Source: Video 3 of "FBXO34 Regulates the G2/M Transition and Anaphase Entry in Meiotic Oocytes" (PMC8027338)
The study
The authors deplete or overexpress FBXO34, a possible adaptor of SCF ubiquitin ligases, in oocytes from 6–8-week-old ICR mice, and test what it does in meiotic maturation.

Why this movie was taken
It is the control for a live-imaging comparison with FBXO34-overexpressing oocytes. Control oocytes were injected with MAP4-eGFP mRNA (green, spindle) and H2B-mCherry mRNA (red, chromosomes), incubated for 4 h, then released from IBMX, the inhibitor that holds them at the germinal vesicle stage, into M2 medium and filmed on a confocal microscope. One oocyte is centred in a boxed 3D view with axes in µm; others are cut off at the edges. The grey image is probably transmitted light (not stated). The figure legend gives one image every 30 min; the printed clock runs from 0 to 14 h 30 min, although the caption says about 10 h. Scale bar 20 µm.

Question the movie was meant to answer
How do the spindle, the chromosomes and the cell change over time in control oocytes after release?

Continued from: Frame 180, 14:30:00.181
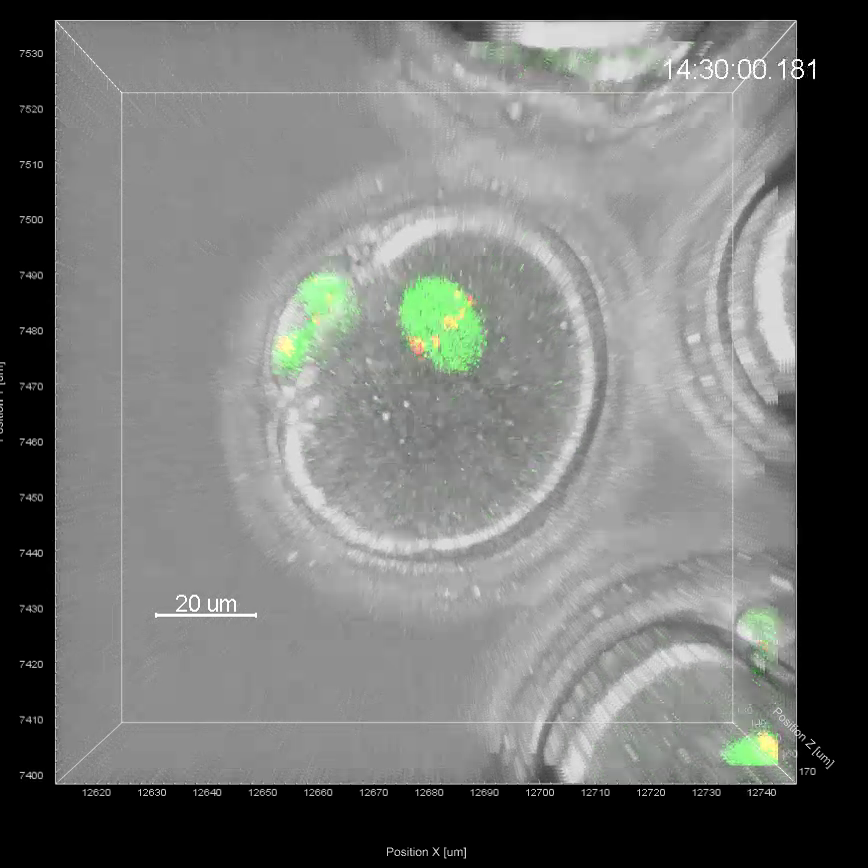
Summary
The oocyte completed meiosis I and built a second spindle. CDK1 activity and chromosomal Ran-GTP are known to drive acentriolar spindle assembly; motors sort poles and align chromosomes, and APC/C triggers homologue separation. Meiosis had already resumed at clock zero, with condensed chromosomes around a microtubule ball. MAP4 signal grew denser while the ball stayed round; from about 3:05 it lengthened along one axis, and a loose chromosome band followed by 4:03. Bipolarity was likely by 5:01 and convincing by 6:58. Chromosomes gathered unevenly into a plate by 8:30, while the spindle shifted toward the cortex in 2-3 µm steps from about 7:30, probably pushed by actin. By 9:04 two chromosome sets lay about 20 µm apart. The polar body bulged by 9:33, and its MAP4-filled neck narrowed to about 3 µm by 10:03. New microtubules probably covered the retained chromosomes by 10:46, without a nucleus re-forming. The MAP4 masses had parted by 11:30, and a second bipolar spindle formed by 12:00-12:33. It persisted to 14:30, probably entering metaphase II arrest, while the polar body's microtubules reorganised.

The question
The movie answers the question clearly for the order of events in this oocyte: ball-shaped spindle (0:00), first elongation (about 3:05-3:34), chromosome band (4:03-5:01), migration (from about 7:30), homologue separation at the cortex (9:04), polar body extrusion (9:33-10:03) and a second bipolar spindle (12:00-14:30). Timing is only partly answered. Germinal vesicle breakdown was missed, the release time is not shown on the clock, and images 30 min apart hide the speed of anaphase and furrowing. Abscission is likely but unproven. Metaphase II arrest is likewise probable but unproven: the chromosome band is as narrow as the meiosis I plate before anaphase, but a small clump stays 2-3 µm off it, and two stable hours do not identify what holds the cell. One fully visible cell cannot show control variability, and the effect of FBXO34 needs the overexpression movie.

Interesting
First, the meiosis I spindle began to lengthen before a chromosome band was visible. At 3:34 it was already about 1.2 times longer than wide, yet chromosomes were scattered as widely along its axis as across it; they narrowed along the axis only from 4:03. Microtubule sorting may set the axis that chromosomes then follow, although other work describes the belt forming within a still spherical spindle (PMC12457643). Confidence is moderate in the order and low in the cause, because a roll could mimic early elongation; 3D tracking every few minutes, with partial kinesin-5 inhibition, would test it.

Second, meiosis II bipolarity appeared within about an hour of the rounded stage, against several hours in meiosis I. Leftover microtubules or organising centres may speed assembly. The difference is clear here, but the cause is a guess; photoactivated tubulin and labelled pericentrin could track reuse.

Third, the second spindle shifted about 6 µm inward in projection by 11:30 and stayed several micrometres inside the visible outline. It may have lost a tether or cortical anchoring, or the oocyte may have rotated. Confidence in true displacement is low; 3D distances to a labelled membrane, with an actin reporter and Arp2/3 inhibition, would distinguish these.

